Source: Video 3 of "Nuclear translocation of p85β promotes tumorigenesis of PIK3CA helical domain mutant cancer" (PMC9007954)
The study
PI3K consists of a p110 catalytic subunit and a p85 regulatory subunit. The gene for p110α, PIK3CA, is often mutated in cancer, mostly in the helical domain (such as E545K) or the kinase domain (such as H1047R). The authors compare wild-type and mutant p110α in cultured human cells and ask how each relates to the regulatory subunit p85β and where p85β is found in the cell.

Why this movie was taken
It is one of three live-cell movies, each with p85β-mCherry and a different GFP-tagged p110α (E545K, wild-type or H1047R). This one is the H1047R kinase-domain mutant. Green is p110α H1047R-GFP, red is p85β-mCherry, and yellow is where the two overlap. The colours appear laid over a grey transmitted-light-type view of the cells, in a single panel. The cell line, frame interval, total duration and scale are not stated, and no clock or scale bar is visible in the frames provided. Many frames in the file are repeats.

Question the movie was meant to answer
Where are p85β and H1047R p110α relative to each other within a cell, and does this change over time?

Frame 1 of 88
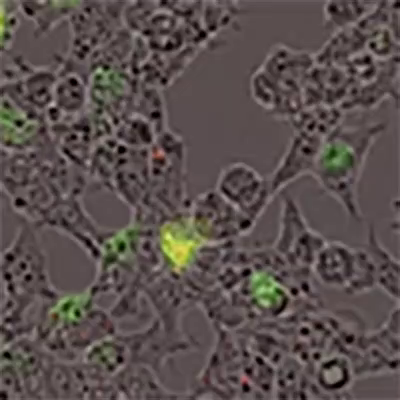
These cultured human cells carry class IA PI3K, a dimer in which p85 stabilises the catalytic p110α, restrains it at rest and, through its SH2 domains, docks it on phosphorylated receptors and adaptors. There p110α converts membrane PIP2 to PIP3, which recruits AKT to drive growth and survival. In other work, H1047R raises activity mainly by strengthening the kinase domain's grip on membrane lipid, whereas helical mutations such as E545K relieve inhibition by p85's nSH2 domain. The movie asks whether p85β stays with H1047R p110α or occupies a separate place in the cell.

At the start, the cells form a patchy, attached layer with spread, pointed processes, and expression is mosaic. Several cells show p110α-GFP with little detectable p85β-mCherry, probably reflecting uneven delivery of the two constructs; untagged p85 could still partner that p110α. One strongly co-expressing cell near the centre is the most informative: both proteins overlap through much of its body, with p85β relatively richest toward its tapered lower end. That fits shared cytoplasmic complexes, but overlap at this resolution cannot prove binding. In a spread cell to the upper right, p110α fills a compact central area; without a nuclear marker, nuclear and perinuclear signal cannot be separated. Elsewhere, small p85β spots lack obvious p110α, and could be aggregates or debris.

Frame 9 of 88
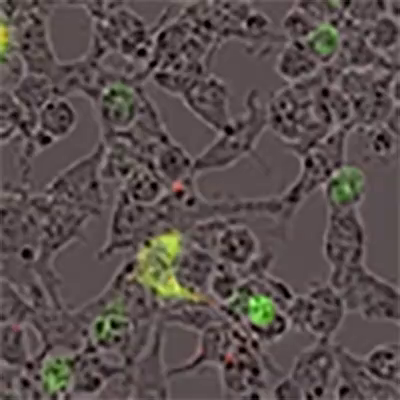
The co-expressing cell, most likely the same one, has remodelled from a compact wedge into a curved body with a long, tapering process running toward a p110α-bright neighbour. p85β and H1047R p110α still overlap through most of that body, so the change of shape did not visibly separate them. The earlier p85β-rich patch has given way to a more even mix, while p85β now predominates toward the thin tip. This could be p85β without its catalytic partner, since p85 also has p110-independent links to the cytoskeleton (PMC7458397), or p110α-GFP may simply fall below detection there. Both proteins fall together, to roughly half or a little more of their surrounding level, over an oval area in the middle of the cell that is probably the nucleus, which favours a mainly cytoplasmic shared pool.

Around it, cells have moved, closing some gaps and opening others, and cells with no detectable tagged p110α show this too, so the motility cannot be credited to the tagged mutant. Several p110α-rich cells still show little p85β; their signal fills rounded areas that could be nuclei or rounded cell bodies.

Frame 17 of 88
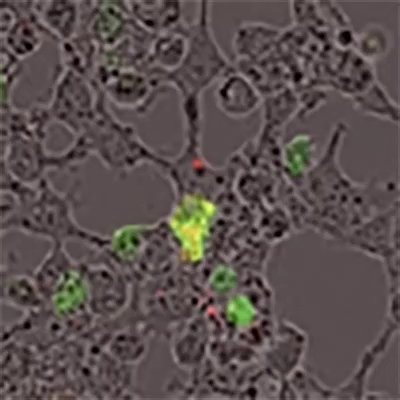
The co-expressing cell, if it is the same one, has pulled in its long process and contracted into a compact, blunt-ended body, so its polarity was short-lived. The change falls between two successive recorded time points, so its true speed is hidden. Such retraction usually needs adhesion release and actomyosin contraction, neither labelled here. H1047R p110α and p85β still overlap through most of the body, but p85β is again relatively enriched in a mid-body patch and at the lower edge. Proteins drawn back from the process, a vesicle-rich region or a thicker part of the cell could each explain this. A dimmer rounded area near the upper end is probably the nucleus; p85β is not concentrated there, favouring a cytoplasmic pool.

The p85β spots near the p110α-bright neighbours remain without the process, so some are probably separate aggregates or debris. Unlabelled cells have also rearranged widely, opening a large gap, so ordinary motility remains sufficient to explain the shape change.

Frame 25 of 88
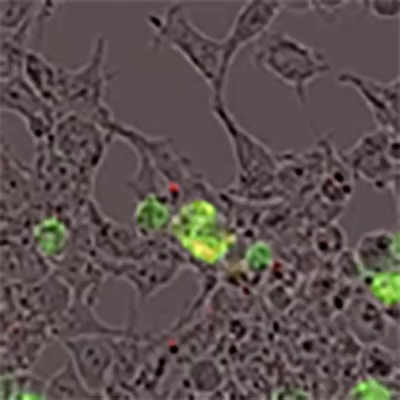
The co-expressing cell, again only probably the same one, has broadened into a rounded, two-lobed body, while H1047R p110α and p85β still share most of it. The balance has shifted: p110α is strong in both lobes, but p85β is now low in the upper lobe and relatively enriched in a patch at the lower end. A p85β-rich patch in the lower part of the body also appeared in the first and previous notes, so some p85β may gather in a recurring compartment, perhaps perinuclear vesicles or an aggregate. The cell's total p85β-mCherry signal is unchanged while its p110α-GFP signal has risen by about a fifth, so more p110α, or thicker cell in focus, rather than fading mCherry makes the rest look p85β-poor. The lobes could be one reshaped cell or two overlapping cells; no division was seen.

Several neighbours hold p110α in round, nucleus-sized areas with darker spots, which could be nuclei with nucleoli or rounded cells.

The surroundings have changed widely. The neighbours that can still be matched have apparently moved by different distances and in different directions, which a shift of the view alone would not produce, so cells here are really migrating.

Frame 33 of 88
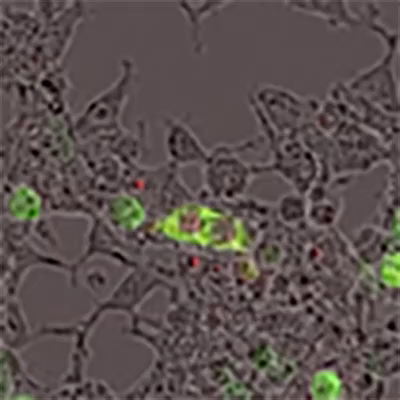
The co-expressing body has flattened and stretched into a spindle, spreading its cytoplasm thinly enough to show two round, nucleus-sized compartments. H1047R p110α and p85β overlap strongly around and between these areas, supporting a shared cytoplasmic pool. Inside them p110α is much weaker, but faint p85β signal remains, most clearly in the left one. If these are nuclei, a small fraction of p85β may enter without its catalytic partner. Out-of-focus cytoplasm should bring p110α signal too, though vacuoles or mCherry background could also explain it without a nuclear marker.

The two lobes seen earlier therefore probably reflect a binucleate cell or two closely apposed cells; no division was captured. The p85β-rich patch has dispersed, weakening my idea of a stable compartment, although p85β is still relatively enriched at the tapered left tip.

The rounded p110α-rich neighbours to the left remain recognisable, so the field is probably the same. The one on the right has apparently dimmed sharply, perhaps through protein loss or a focus change.

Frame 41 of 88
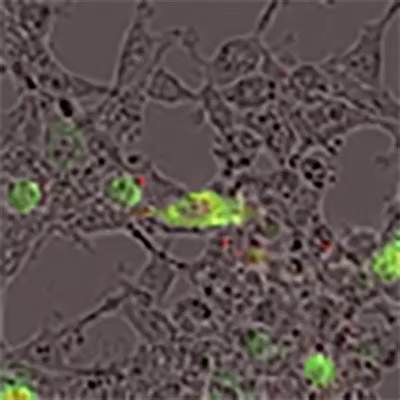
The co-expressing cell has kept its spindle shape but rearranged its interior. One oval p110α-poor compartment, left of the cell's middle, now stands where there were two. Two nuclei could have moved together or overlapped, or the right-hand compartment may have been a vacuole or a second cell, so my binucleate reading is weaker.

Inside this compartment p110α is evenly low, about a third of the level around it. p85β falls less, to about half, and is graded, highest toward the compartment's right margin. p85β is therefore not concentrated there; it only looks prominent because p110α has dropped further. Some nuclear p85β without its catalytic partner remains possible, but cytoplasm above or below the compartment adds both signals and there is no nuclear marker. Around it, H1047R p110α and p85β still overlap broadly, and p85β remains relatively enriched at the thin left tip, with a fainter mixed signal now extending from the right end.

The rounded p110α-rich neighbours and small p85β spots have moved by less than a cell diameter, whereas unlabelled cells have bridged much of the upper gap and opened others, as motile cells would.

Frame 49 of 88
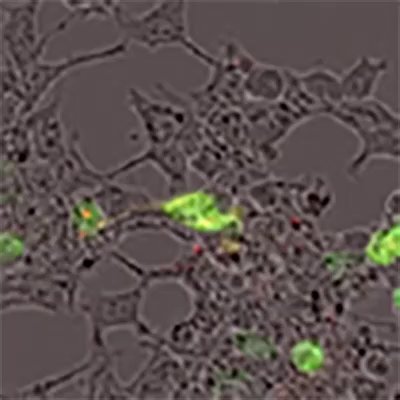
The co-expressing cell has contracted its body while leaving, or extending, a long thin process toward the p110α-bright neighbour on its left. That neighbour has apparently moved away, so the process could be active protrusion or a tether stretched between attached cells. A faint mixed signal runs along it, relatively richer in p85β than the body is, so the p85β bias seen at the thin left tip continues. In so little cytoplasm, p110α-GFP may simply be hard to detect.

The body still contains both proteins, but H1047R p110α now dominates its upper left and overlap with p85β is clearest toward the lower right. The p110α-poor interior with residual p85β is no longer distinguishable. Thicker cytoplasm may hide it, but my suggestion of nuclear p85β is now weaker.

Bright p85β spots now overlie the left neighbour. They could be aggregates inside it or the process's tip and debris lying across it; transfer between cells cannot be inferred.

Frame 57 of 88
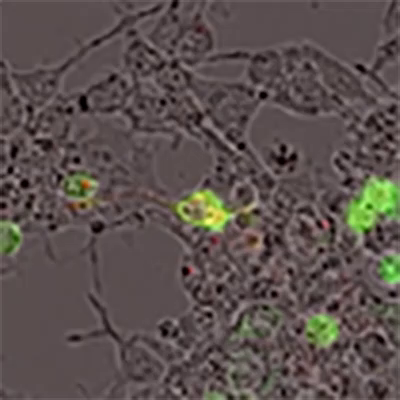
The co-expressing cell has contracted by about another fifth in area into a small, compact body while keeping its long left process, so cell-body retraction and process maintenance are proceeding separately. Along the middle of that process only p85β is detectable, although faintly, while a short process at the opposite end carries a mixed signal. The p85β bias is therefore not shared by all thin extensions, although weak p110α-GFP could still be missed in the longer one.

Within the body, a round, nucleus-sized compartment poor in H1047R p110α has reappeared, ringed by both proteins. p85β drops there almost as far as p110α does, each to less than half of its level in the ring, so this looks like shared exclusion from a nucleus or vacuole and gives little support to p85β entering alone. Overlap persists around it, with p85β strongest toward the lower right.

The bright p85β spot has moved with the left neighbour, so it is probably inside or attached to that cell rather than loose debris. A dim p110α cell below now shows signal around a clear, nucleus-sized area, favouring cytoplasmic p110α there too. Unlabelled cells have again rearranged widely.

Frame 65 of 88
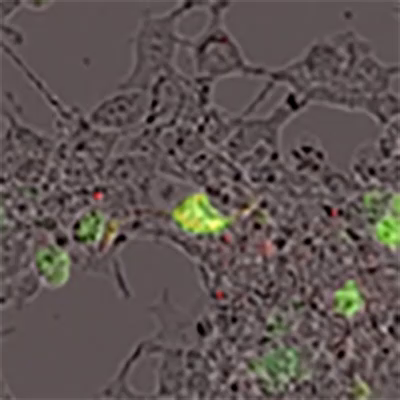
The co-expressing cell has changed from a compact body into a notched wedge without gaining area, while keeping both opposite processes, so body shape and process maintenance still vary separately. H1047R p110α and p85β overlap across most of the body, with p110α stronger toward the upper right and small relatively p85β-rich patches at the left and lower right. The p110α-poor compartment is again indistinct, so its visibility probably depends on cell thickness or focus.

The long left process still shows p85β but almost no p110α along its middle, yet a spindle-shaped swelling near its far end holds both proteins about equally. If that swelling belongs to this process, p110α can reach its tip. The bare shaft could then hold little p110α, or too little to pass the cut-off of the image display.

A small rounded body beside the co-expressing cell, which earlier carried both labels, now probably shows p85β alone. Selective loss of p110α, or quenching of GFP in an acidic, degrading fragment, could do this without the proteins being sorted in a living cell.

The left p110α-bright neighbour now lacks a bright p85β spot, and a similar one lies apart from it, so my placement of that spot in or on this neighbour is doubtful. The dim p110α cell below, if the same, now looks filled, weakening its cytoplasmic reading.

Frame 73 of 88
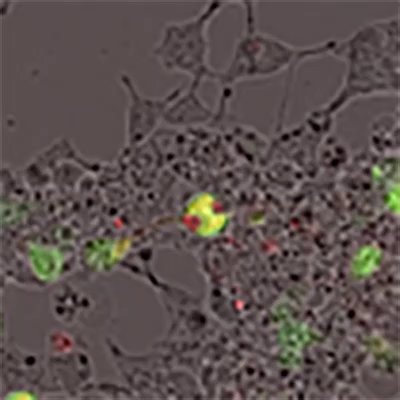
The co-expressing cell has rounded up, and H1047R p110α is now shut out of part of it more sharply than in most earlier notes. The two proteins overlap through a central band, while p110α is undetectable in two pockets at opposite margins, one at the base of the long left process. p85β is not enriched there in absolute terms: it stays close to the level of the neighbouring band in the left pocket and at somewhat over half of it in the smaller right one. The distinctive event is therefore p110α exclusion from spaces that p85β still occupies. They recall the paired compartments seen in the spindle-shaped cell, and the left one is only modestly smaller than those, so nuclei or nuclear lobes pushed to the edge are possible. Vesicles or p85β-bearing fragments pressed against the cell are also possible. Rounding may have exposed them; division is not evident.

The left process now runs to the mixed-signal swelling beside the p110α-bright neighbour, strengthening the view that both proteins reach its far end, although its middle still shows mainly p85β. The right process has mostly disappeared. A small spot containing both proteins lies apart from the body; a similar one already lay beside that process earlier, so it is probably a separate fragment or cell.

The far-left p110α neighbour now has a weaker centre, favouring cytoplasmic p110α there, while another co-expressing body has come into view at the lower-left edge.

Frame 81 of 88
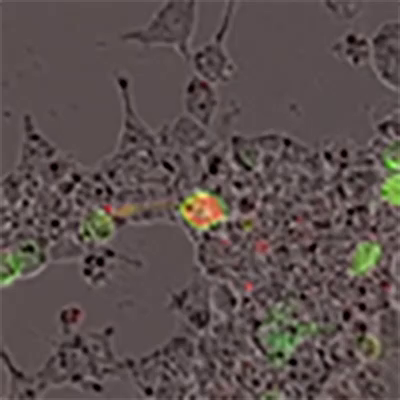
The co-expressing cell stays compact, but it has lost much of its H1047R p110α signal while keeping its p85β. Total p110α-GFP in the body is down by nearly a third since the previous note, whereas p85β-mCherry is slightly up, so p85β now dominates for the first time. The p110α-free pockets are gone. p110α remains as a rim with a much dimmer interior, while p85β fills the mottled core and reaches into the inner rim. The two patterns no longer rise and fall together. Other p110α cells kept most or all of their brightness, so bleaching or a changed exposure does not explain the fall.

The rim could be p110α held at the plasma membrane, which would suit H1047R's stronger membrane binding (PMC9837058), and the core could include a nucleus holding p85β. Loss of the p110α protein, or acidification and damage in a dying rounded cell that dims GFP more than mCherry, would give the same picture without p85β having moved. The pockets' disappearance argues against their having been stable paired nuclei.

The left process has straightened, as if under tension. p110α is now detectable along its shaft beside p85β, although the body has dimmed, so its earlier absence there was not simply faint expression; p110α may have entered, or the shaft may have thickened or come into focus. The mixed swelling lies in line with the shaft, its tip still close to the p110α-bright neighbour, so it probably belongs to the process.

At the lower right, a dim cell shows both proteins around a weaker centre, so p85β is not centrally enriched in every co-expressing cell.

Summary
Class IA PI3K pairs a p85 regulatory subunit with catalytic p110α, which makes PIP3 at membranes. Expression was mosaic: many cells showed H1047R p110α-GFP with little p85β-mCherry, and one strongly co-expressing cell, probably the same one throughout, carried most of the evidence. The file holds only eleven distinct time points and no clock, so times are frame numbers.

Both proteins overlapped through much of this cell at frame 1. It extended a process (9), retracted it (17), broadened (25) and stretched into a spindle (33–41), with nucleus-sized areas that excluded p110α more than p85β. From 49 its body shrank stepwise, with no regain of area at 65, while it kept a long process, and it was rounded at 73, when p110α was absent from two marginal pockets that still held p85β. By 81 its p110α signal had fallen to about half of its level at 65 while p85β rose slightly, leaving p110α mainly as a rim. Unlabelled neighbours rearranged too, so the shape changes cannot be credited to the tagged mutant.

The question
Partly answered. p85β and H1047R p110α share the cytoplasm for most of the movie: their patterns rise and fall together closely at 1 and 9, fairly closely from 17 to 65, less at 73 and not at all at 81. In nucleus-like areas both proteins were reduced alike at 1, 9 and 17. At 33, 41 and 73 p110α dropped further than p85β, but p85β never exceeded its surroundings there, and at 57 the two fell almost equally. Late p85β dominance reflects falling p110α signal more than p85β accumulation. In other work p85β leaves helical-domain mutants and enters the nucleus (PMC11665392). This H1047R cell shows no clear nuclear accumulation before the end, and frame 81 is ambiguous without a nuclear marker or optical sections. In one companion movie the two labels stay tightly matched; in the other the p85β-to-p110α ratio roughly doubles as p110α-GFP fades, so late GFP loss is not peculiar to this cell. Overlap does not prove binding, and one cell is too few.

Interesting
First, the co-expressing cell loses p110α-GFP selectively as it rounds (73–81), while other p110α cells keep most or all of theirs. It could be p110α degradation, GFP dimming in an acidified or dying cell, or a redistribution with p110α held at the membrane. I am confident of the loss but not of its cause. A viability dye, nuclear and membrane markers, confocal stacks and a swapped-tag control would test it.

Second, the long process persists while the body shrinks (49–81). Its terminal swelling holds both proteins (65–81), but its middle shows almost only p85β at 57–73 and both at 81. It could supply PIP3 locally or simply be a tether holding trapped cytoplasm. I am fairly sure it persists and unsure of its function. A PIP3 sensor, adhesion markers and a p110α inhibitor would separate these.

Third, p85β-signal spots without p110α often lie beside dark granules or cell debris, and a small body next to the co-expressing cell that carried both labels (33–57) probably became p85β-only (65–81). Acidic compartments quench GFP while mCherry survives (PMC11864615), so such spots may be degrading fragments or lysosomes rather than free p85β. The loss is clear, its cause a guess. LAMP1 staining, lysosome neutralisation and untransfected controls would test it.

